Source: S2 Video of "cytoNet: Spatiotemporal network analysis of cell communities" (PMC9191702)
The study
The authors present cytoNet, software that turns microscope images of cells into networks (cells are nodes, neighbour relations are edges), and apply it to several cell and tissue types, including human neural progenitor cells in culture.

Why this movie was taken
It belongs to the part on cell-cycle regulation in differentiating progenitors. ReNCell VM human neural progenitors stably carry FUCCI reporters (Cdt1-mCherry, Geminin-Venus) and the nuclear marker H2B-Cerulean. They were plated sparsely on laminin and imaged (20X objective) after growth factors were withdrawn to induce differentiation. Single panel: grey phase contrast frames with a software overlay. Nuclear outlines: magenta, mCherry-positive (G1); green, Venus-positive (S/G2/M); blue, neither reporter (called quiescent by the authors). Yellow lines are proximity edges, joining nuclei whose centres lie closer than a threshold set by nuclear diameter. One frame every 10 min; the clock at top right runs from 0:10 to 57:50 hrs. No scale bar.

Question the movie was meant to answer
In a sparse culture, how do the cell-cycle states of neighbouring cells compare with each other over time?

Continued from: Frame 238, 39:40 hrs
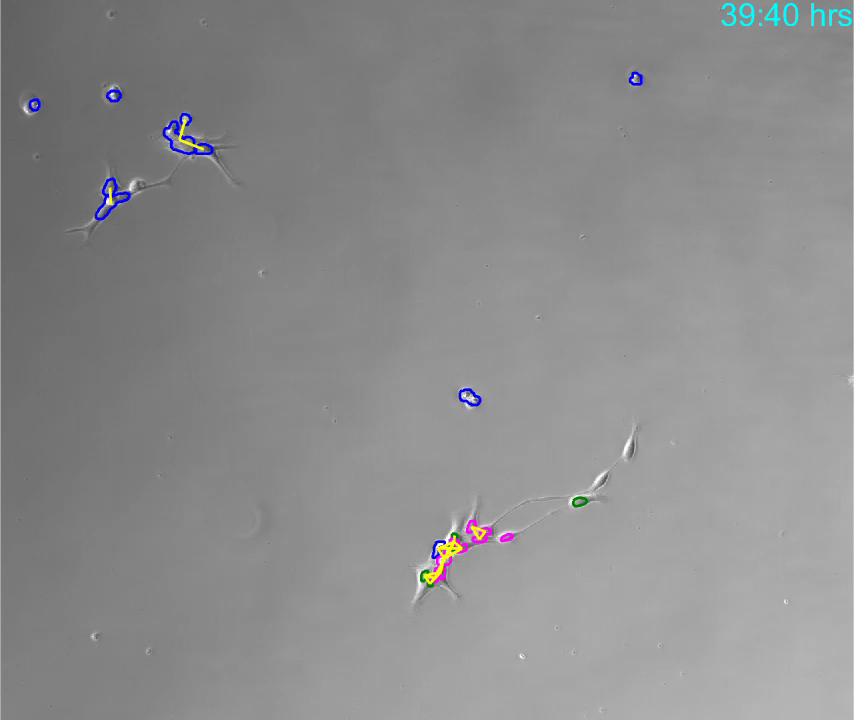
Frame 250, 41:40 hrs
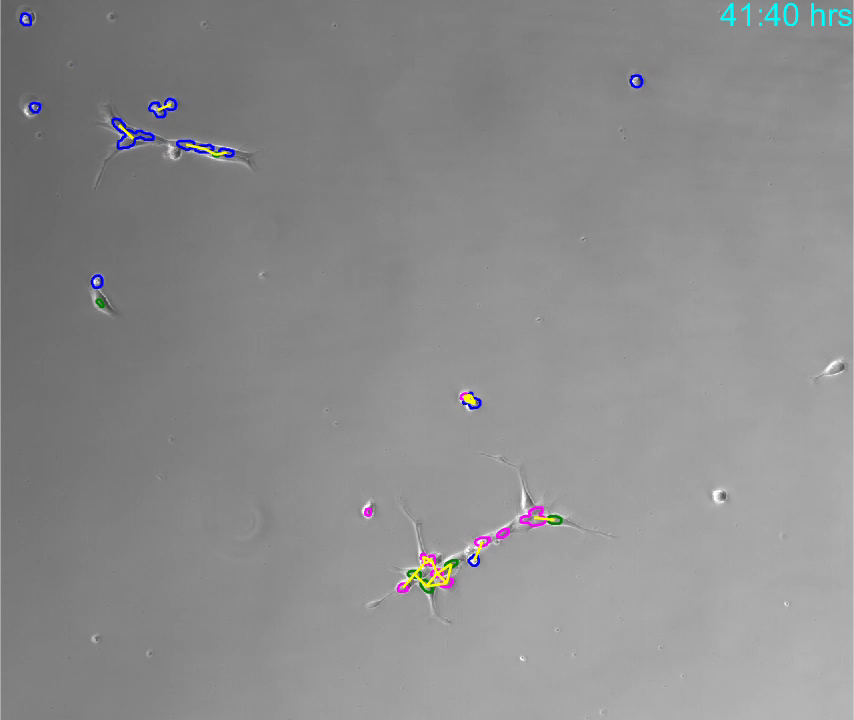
The progenitors are trading partners by migration, and the two networks recombine. In the smaller cluster, the two dark groups pull together by 40:20 and stretch into a chain, but one cell breaks away, drags a compact, probably dying body with it, and crawls off alone. It leaves from the group that the newcomer had not joined. Its outline alternates between dark and Geminin-positive from 41:00, and in the raw reporters its Geminin is rising from about 40:40, as is faint Geminin in about three nuclei of the chain. This cluster is starting another S phase, about 14 hours after the last, and "quiescent" mislabels early S.

In the large cluster, Cdt1-positive cells migrate along the process bridge and reach the Geminin-positive leader by about 41:00. By 41:40 an edge finally records this mixed-phase contact. In the main group the last second-round cell loses its bright Geminin by 40:50, so that exit has spread over about nine hours. The roughly three Geminin-positive nuclei at 41:40 are therefore new S-phase entries, beside relatives still in G1. One unoutlined spindle cell detaches and rounds as it drifts off.

The compact isolated cell briefly reads Cdt1-positive although its raw signal is at background, so this is threshold noise rather than G1.

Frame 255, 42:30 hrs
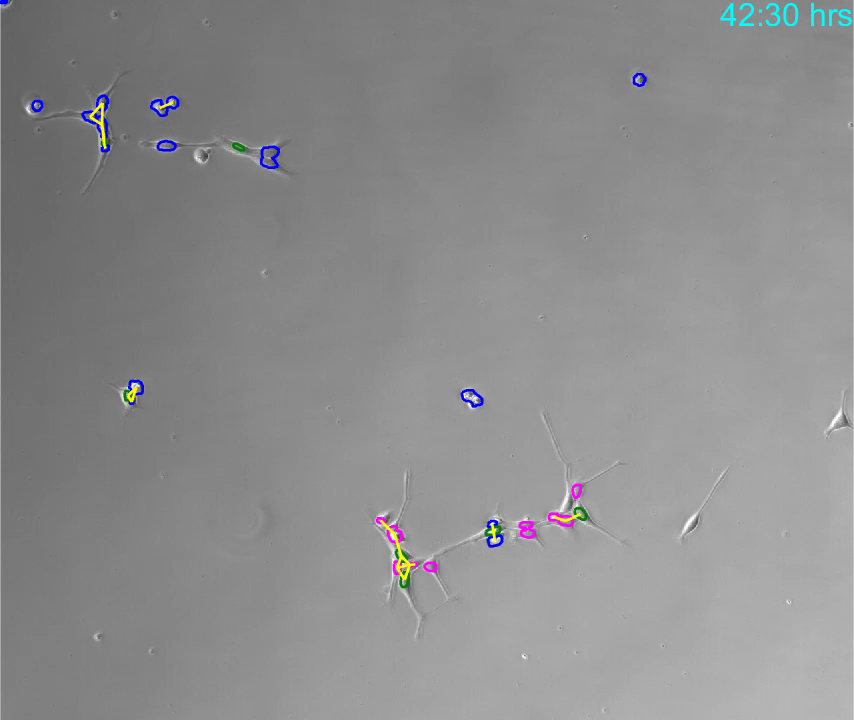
The progenitors are migrating apart and regrouping within a single cell-cycle phase. In the smaller cluster, a Geminin outline appears by 41:50 in the group farther from the compact bodies and persists through 42:30. The other group reads dark, but the raw reporters show faint Geminin in both, so S-phase entry is under way on each side and only partly crosses the detection threshold. The two pull in opposite directions until the dark cell between them lets go, separating relatives whose phases are close.

The lone cell is Geminin-positive in every frame, which places it in S/G2/M. It contracts and moves faster after 42:10, still carrying its compact body, and the edge between them links a living cell to a probably dying one.

In the large cluster, a Geminin-positive cell crawls out along the process bridge to two dark, compact bodies midway. This redistributes mixed phases without clear new S-phase entry. The Cdt1-positive cells behind it stretch toward another compact body and reach it by 42:30.

The detached unoutlined cell respreads as one bipolar cell with a long process, so its rounding reflected weak adhesion rather than mitosis.

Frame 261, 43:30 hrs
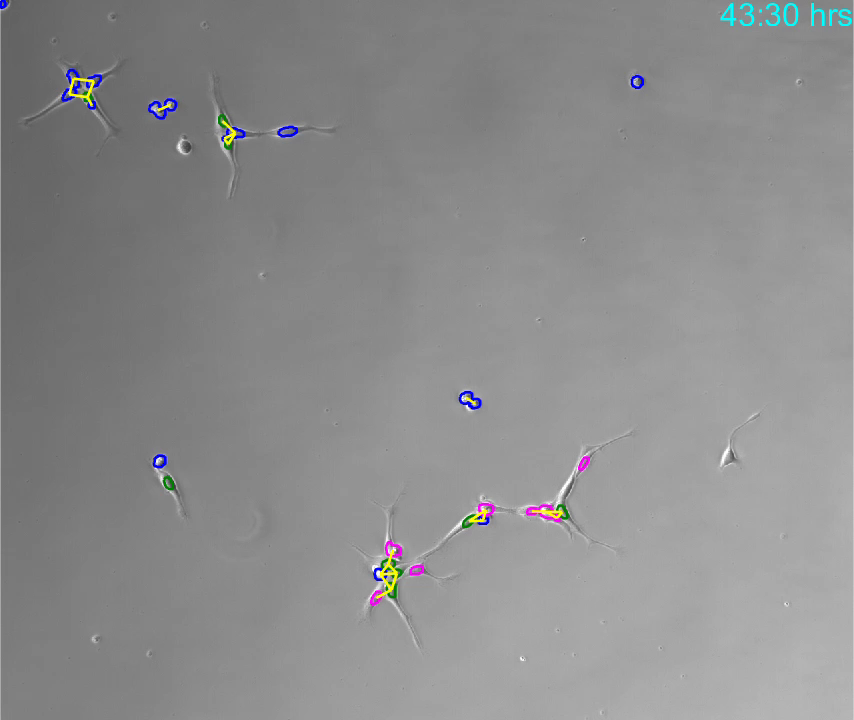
The smaller cluster is moving into S phase on both sides of its split. One group holds a Geminin-positive nucleus from 42:40, and the other goes from one such nucleus to two, the second flickering until 43:10. Separated relatives are therefore reaching S phase within hours of each other, which fits shared lineage timing better than current contact. One group releases its compact body and packs four nuclei together; in the other, cells close up along their connecting processes, probably by actomyosin pulling.

In the large cluster, the main group contracts around 43:00, respreads, and probably draws in its compact body. A Cdt1-positive cell slides along the bridge to the Geminin-positive cell midway, adding mixed-phase edges without clear phase change.

The lone Geminin-positive cell respreads and crawls away with its compact body trailing. The unoutlined cell rounds at 43:00 and respreads undivided. Isolated compact bodies read Cdt1-positive together at 43:00–43:10, supporting threshold noise over G1.

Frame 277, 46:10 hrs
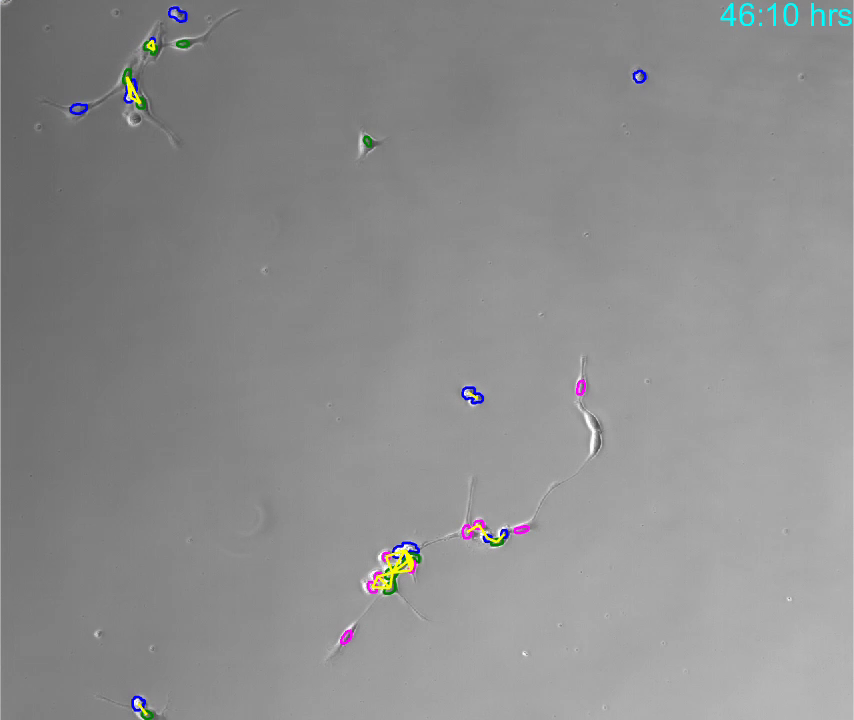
The large cluster is splitting into faster and slower cyclers. In the previous round, all outlined nuclei reached Geminin about ten hours after Cdt1 emerged. Now, nine to fourteen hours after mitotic exit began, about seven or eight nuclei remain Cdt1-positive while about five carry Geminin, four of them in the main group. G1 is probably lengthening in some relatives as mitogen signalling wanes, while others keep close to their earlier pace; mixing prevents tracing most cells.

Motility still rewires contacts: the cell midway along the bridge hauls the two compact, probably dying bodies into the main group, while a Cdt1-positive cell joins the outer group. The wandering unoutlined cell meets another such cell by 46:10, and together they reconnect a detached Cdt1-positive cell to the chain, without an edge. Both unoutlined cells gained Geminin at about 45:00, nine hours after the division at 36:10 that probably produced them, so this pair too enters S phase in step.

The smaller cluster's halves rejoin by 45:40, with Geminin-positive nuclei rising from three to about four, consistent with continuing S-phase entry. A dark cell leaves it at 44:00 and gains Geminin on its own, flickering before it settles, so S-phase entry proceeds without contact.

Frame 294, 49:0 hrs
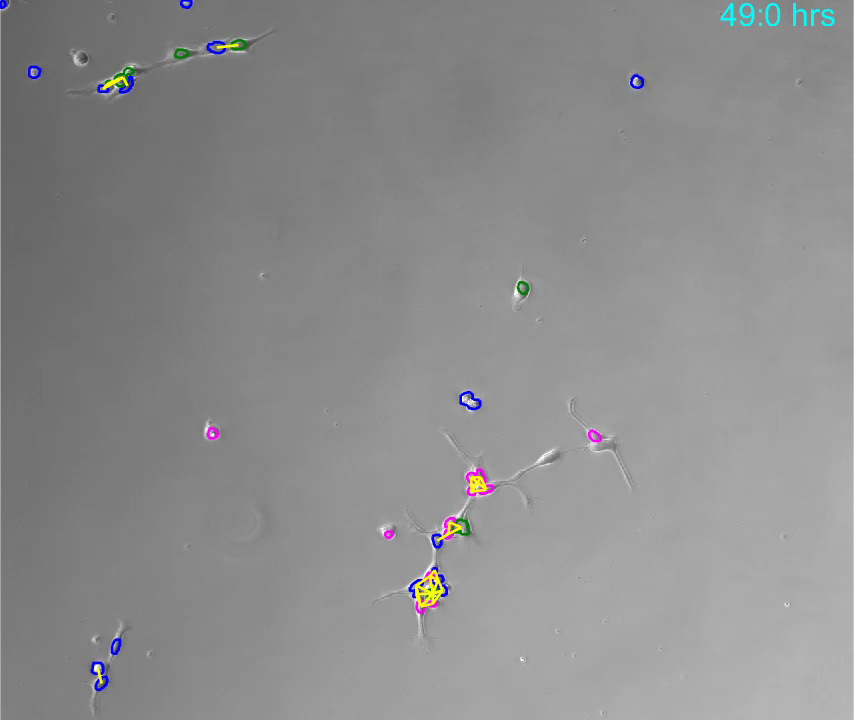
G1 is clearly lengthening in part of the large cluster while other relatives divide. Its outer group is wholly Cdt1-positive at 49:00, as is the detached spindle cell, 12 to 15 hours after their likely mitotic exit, about the length of the whole previous cycle. This fits fading mitogen drive, with lasting cell-cycle exit possible but unproven. In the main group one cell loses Geminin at 47:20 and dark nuclei take its place, a probable third-round division about 15 hours after the second. Three nuclei still carry Geminin at 49:00, although crowding hides some from the outlines. Relatives merge into one chain by 48:00, then pull into three clumps with different phases. Two compact bodies leave this cluster; the first keeps weak but real Cdt1 from 46:40 and may be a detached, dying G1 cell.

Near the lower edge, the lone Geminin-positive migrant from the smaller cluster, still carrying its compact body, rounds from 47:10, loses Geminin by 47:40 and becomes two dark spindle cells by 49:00, a division away from the clusters. The other lone cell, still Geminin-positive, extends a process by 47:30 and its soma then follows. The smaller cluster keeps about four Geminin-positive nuclei.

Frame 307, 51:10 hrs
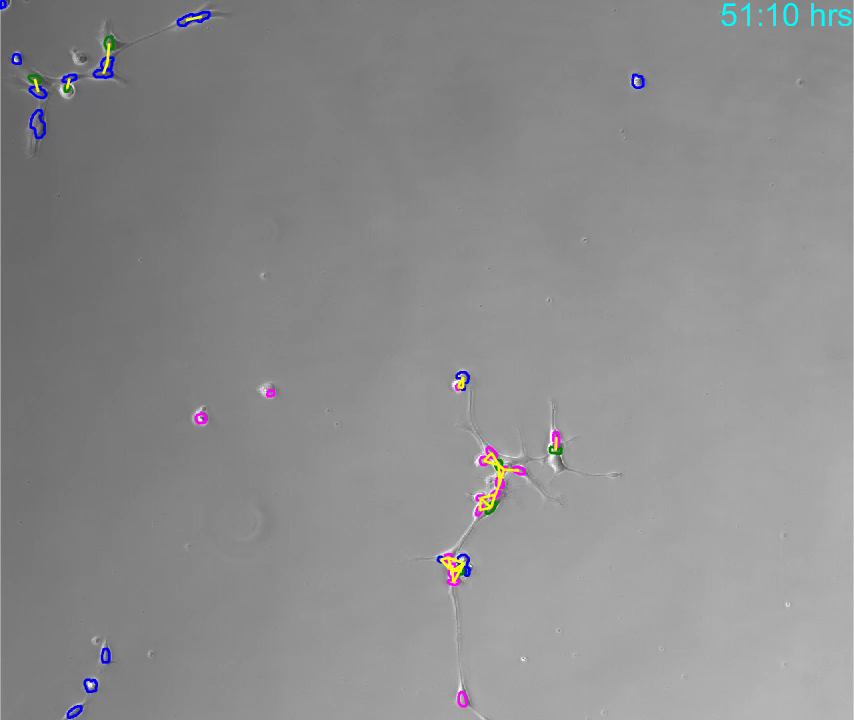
G1 continues to lengthen in the large cluster, and these G1 cells remain highly motile. One Cdt1-positive cell sends a process out of the lower group at 49:20 and follows it with its nucleus by 49:40. By 51:10 it is far away, still Cdt1-positive and tethered by a long trailing process. Most of the upper outlines also keep Cdt1, while two or three nuclei there show Geminin again in the outlines as cells unpack from 49:20; the raw reporters held it throughout.

The lone Geminin-positive cell meets the detached Cdt1-positive spindle cell by process at 50:30, then closes up enough to earn an edge by 51:10. Neither has changed phase, but 40 minutes of contact is too short to test alignment.

The two daughters near the lower edge respread but remain dark three and a half hours after Geminin loss. Their parent came from the smaller cluster, so this supports inherited weak Cdt1-mCherry expression. That cluster's Geminin-positive nuclei fall from about four to two or three from 49:20, probably as some leave mitosis, while it unpacks into a branched, mostly dark chain; one Geminin-positive cell is round, possibly premitotic.

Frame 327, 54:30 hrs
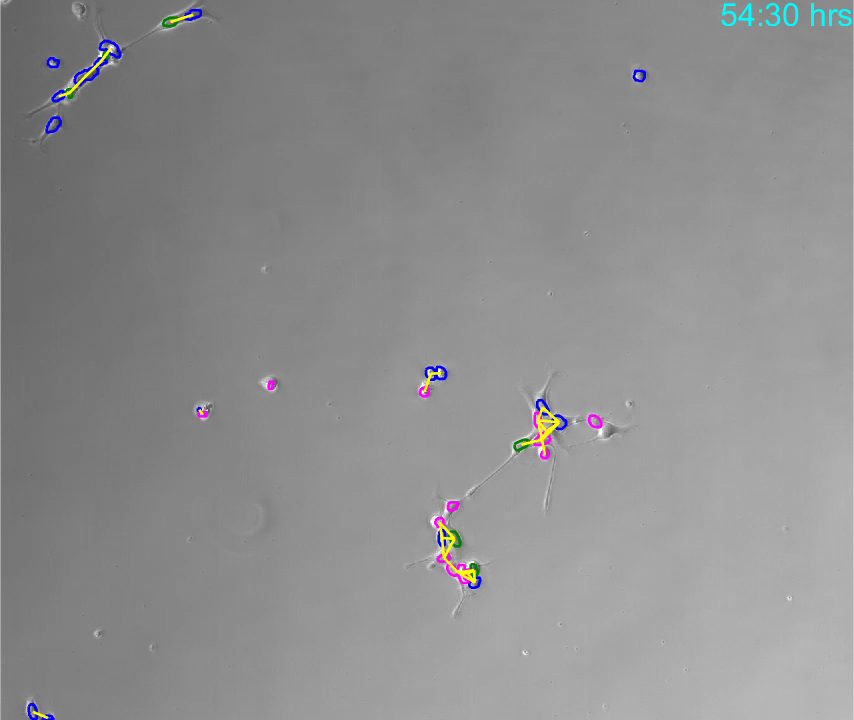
Long-lasting G1 now dominates the large cluster. Most outlined nuclei remain Cdt1-positive and only about three carry Geminin, 14–22 hours after the second-round mitotic exits, as long as or longer than the previous whole cycle. Two cells can be followed: the tethered explorer holds Cdt1 from at least 45:30 to 53:30, and the spindle cell from at least 43:30 until it joins other Cdt1-positive nuclei after 51:00, each growing brighter as expected when Cdt1 keeps accumulating. This strengthens the case for waning mitogen drive; in other work Ki67 falls more than tenfold within three days of withdrawal in this line (PMC6380223). The explorer reverses and rejoins the lower group by 54:00, probably drawn along its own process. The two lower groups merge, leaving one long strand to the upper cells.

The lone cell that had just met a G1 partner loses Geminin at 51:20, and two dark outlines take its place in the same frame: a division. It left the smaller cluster at 44:00, and its daughters stay dark among Cdt1-positive neighbours, as inherited weak Cdt1-mCherry predicts.

In the smaller cluster, a Geminin-positive cell slides along the strand to the dark tip cell without either clearly changing phase; the round cell yields no clear division. Two dark cells re-enter at the lower edge, and if they are the earlier daughters, Cdt1 has stayed invisible for over six hours.

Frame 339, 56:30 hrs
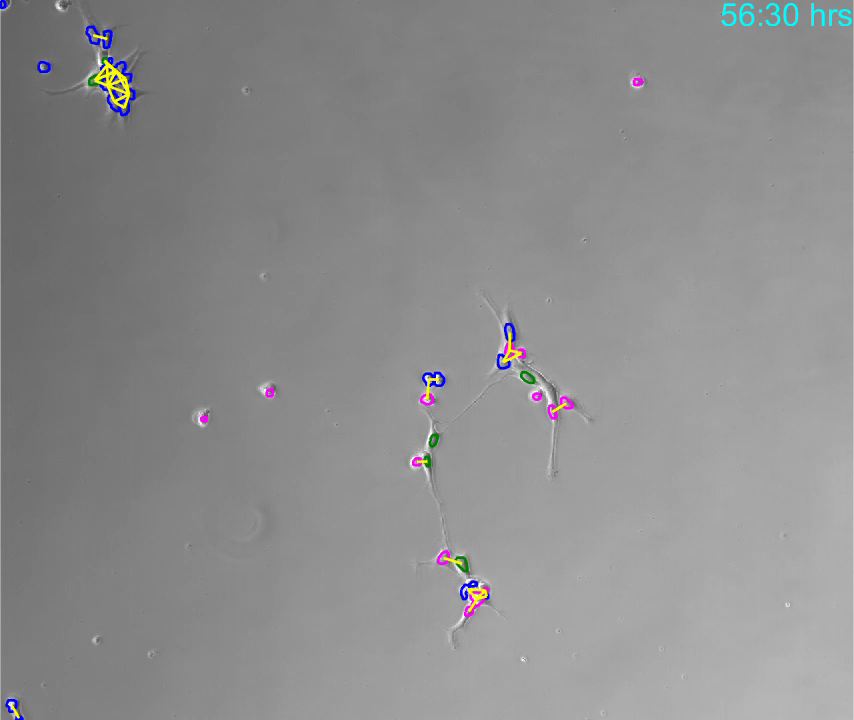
S-phase entry continues for some cells in the large cluster beside others still in long G1. The cell leading the lower group up the strand reads Cdt1-positive to 55:40, though the raw reporters already show Geminin alongside it from about 54:20, then carries Geminin alone from 55:50: a G1/S transition as Cdt1 is destroyed and APC/C inactivation lets Geminin build up. Its Cdt1 was about five times weaker than in the long-G1 nuclei nearby, so it may be a recently born cell rather than one ending a long G1. The dark cell behind it gains Geminin by 56:10 and was probably in early S, not quiescent. Both migrate away from the lower group through this transition, paying out a long process; many relatives remain in G1.

The upper group stretches into a chain. Two unoutlined Geminin-positive cells beside it round at 55:10 and lose Geminin by 55:30 as extra round bodies appear, then respread by 55:50: they probably divide almost together. Two dark outlines there are probably the daughters born at 51:20, still dark after five hours among Cdt1-positive neighbours, supporting weak reporter expression.

The smaller cluster reels in its outlying pair by 55:10 and packs together, probably through actomyosin tension and cadherins. Its outlines stay mostly dark, but faint raw Geminin is rising in two or three nuclei by 56:30, probably the start of another S phase.

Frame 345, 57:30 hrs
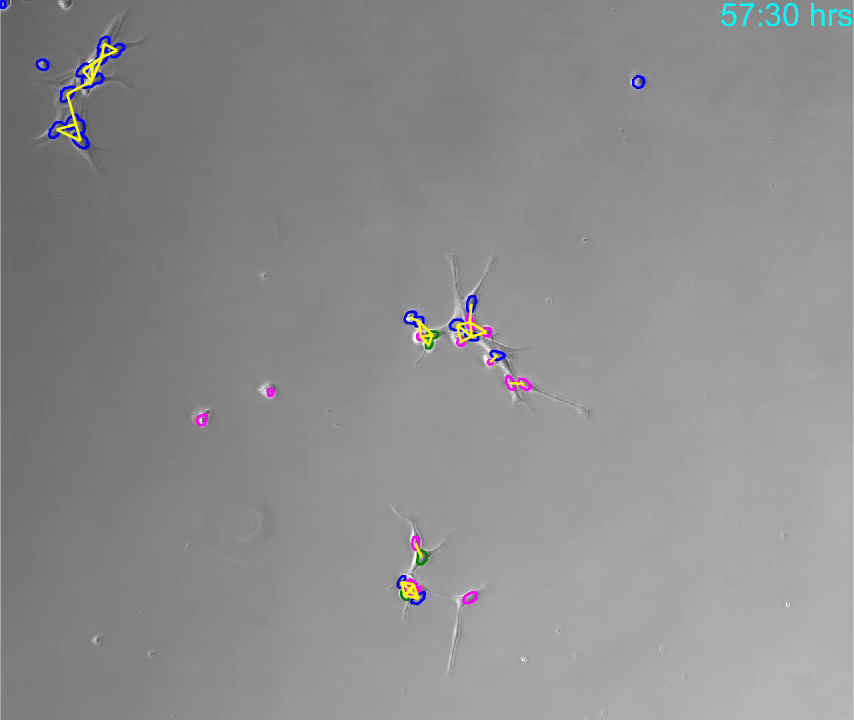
The S-phase pair in the large cluster snaps free of the lower group and joins the upper one, so these progenitors again change partners faster than phase. The strand is taut until 57:00. By 57:10 it has detached, and the pair contracts toward the upper group, arriving beside it at 57:30. Actomyosin tension probably broke a weakening contact. Geminin stays visible in the pair, though crowding often hides one nucleus. A Cdt1-positive cell crawls out of the lower group from 56:40 without leaving G1, still tethered by a thin thread.

In the upper group one large Geminin-positive nucleus becomes two separate spots at 57:10 and loses its signal by 57:20: a division, with APC/C clearing Geminin from both daughters among Cdt1-positive neighbours.

The smaller cluster unpacks into two linked groups and its outlines read wholly dark at 57:30. The raw reporters nevertheless show faint Geminin in two or three nuclei throughout, so these cells are probably in early S just below the detection threshold rather than quiescent, and one crosses it at 57:20.

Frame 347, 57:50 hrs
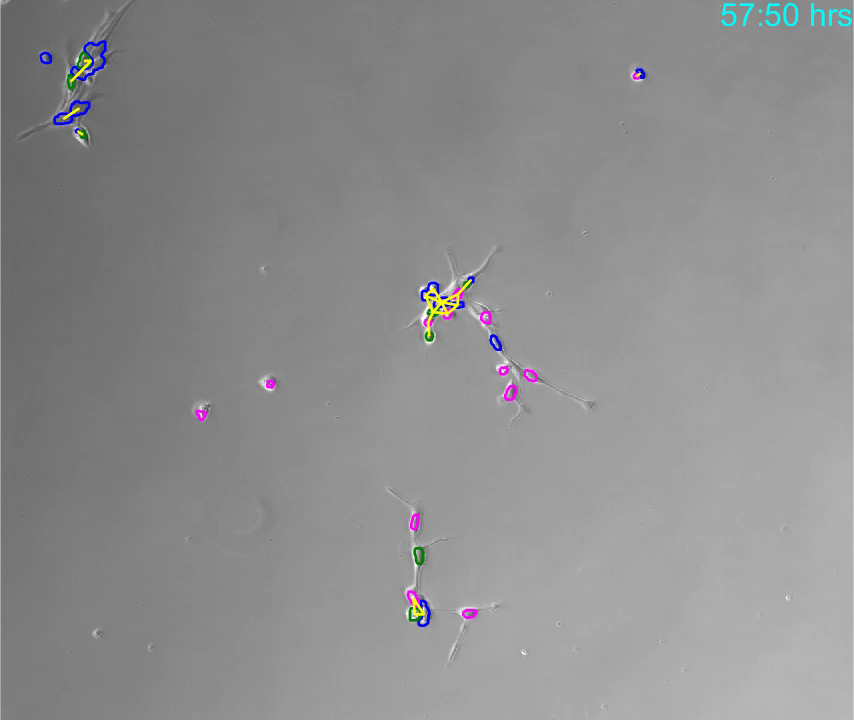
The movie ends with the progenitors still motile and neighbouring cells mixed in phase. In the large cluster, the S-phase pair merges into the upper group by 57:40, gaining edges to Cdt1-positive and dark cells; the Geminin-positive cell at that group's margin at 57:50 is probably one of the pair. In the lower group, a Cdt1-positive and a Geminin-positive cell slide apart along one strand and lose their edge though still linked, so the network again misses a mixed-phase contact. The tethered G1 cell shortens its long process and extends another away from the group, probably steering by trading adhesions.

The smaller cluster shows Geminin outlines in one nucleus at 57:40 and about three by 57:50, as its rising signal crosses threshold: another round of S phase, about 15 hours after the last began. One cell withdraws its processes and becomes compact, which could concentrate its reporter; lost grip would look alike. Over the movie, early synchrony decays within the large cluster, consistent with shared birth timing more than contact-driven alignment, while the smaller cluster keeps its pace.

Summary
ReNCell progenitors grip laminin, migrate and tug on one another through processes while CDK, SCF-Skp2 and APC/C activity drives their cycle. FUCCI reports that cycle: Cdt1 marks G1 and Geminin S/G2/M. Growth factor withdrawal did not stop it at once, and v-myc in this line (PMC1888696) may help. The large cluster began wholly Cdt1-positive (0:10), reached Geminin by 7:30–14:10, left mitosis one cell at a time over about three hours (14:30–17:40), and returned to Cdt1 with about eight outlined nuclei instead of five. All eight carried Geminin by 27:20. The second exit took about nine hours (32:00–40:50). After it the relatives diverged: some were in S phase by 41:40 and one probably divided at 47:20, while many stayed Cdt1-positive at 49:00–54:30.

The smaller cluster showed almost no Cdt1, even in the raw reporters, but kept time: Geminin began rising near 12:00, 26:00, 40:40 and 56:30, every 14–16 hours. Two migrants from it divided alone (47:40, 51:20). Unoutlined cells also cycled, dividing at 20:00, 36:10 and, probably, 55:20. Several compact bodies, probably dying cells, never spread. By 57:50 both clusters were looser, mixed-phase groups.

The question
Partly answered. Early neighbours mostly matched: one cluster was all Cdt1-positive while a separate pair was Geminin-positive (0:10), that pair divided within 20 minutes of each other (6:20–6:40), and the large cluster was uniformly Geminin-positive at 27:20. Agreement then decayed, with mixed phases among neighbours at 33:50, 39:40, 49:00 and 57:50, and mitotic exit spreading from three to nine hours in one generation. The two clusters were out of phase at 32:30. Separated relatives could still match: the unoutlined sisters entered S phase together (26:10), and spread cells agreed at 27:20 despite few edges. Shared birth timing therefore fits better than contact signalling; in other cells, cycle lengths correlate among sisters and cousins (PMC7018508). Lineage was not fully traced, signalling was not perturbed, and contacts between phases were mostly brief. Missed nuclei, crowding, dark cells of uncertain phase and edges to dying bodies limit the comparison, and two clusters are few.

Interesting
1. The smaller cluster and its emigrant daughters stay dark for hours, yet repeatedly enter S phase. Their Cdt1-mCherry is at background in the raw reporters, and outlines miss faint early Geminin, so "quiescent" is largely wrong here. Fairly sure; unequal reporter expression between lineages is the likely cause. Test: EdU pulses, and Cdt1, Ki67 and p27 staining of dark cells.

2. G1 lengthens only after another full cycle without added growth factors, and unequally (46:10–54:30): some large-cluster relatives and the whole smaller cluster hardly slow. Inherited mitogen memory, such as cyclin D, may run down at different rates, or v-myc levels may differ. The divergence is fairly sure; the mechanism is a guess. Test: lineage tracing with a CDK2 sensor, Myc staining, and restoring growth factors at set times.

3. Processes seem to act as tension cables: a round cell springs back to its cluster (38:50) just before its Geminin vanishes at 39:10, and a taut strand detaches before a pair contracts (57:00–57:10). Mitotic rounding may loosen grip and let tension keep relatives together. The recoil is visible; actomyosin is probable. Test: laser-cut the processes, inhibit myosin with blebbistatin, or block N-cadherin.

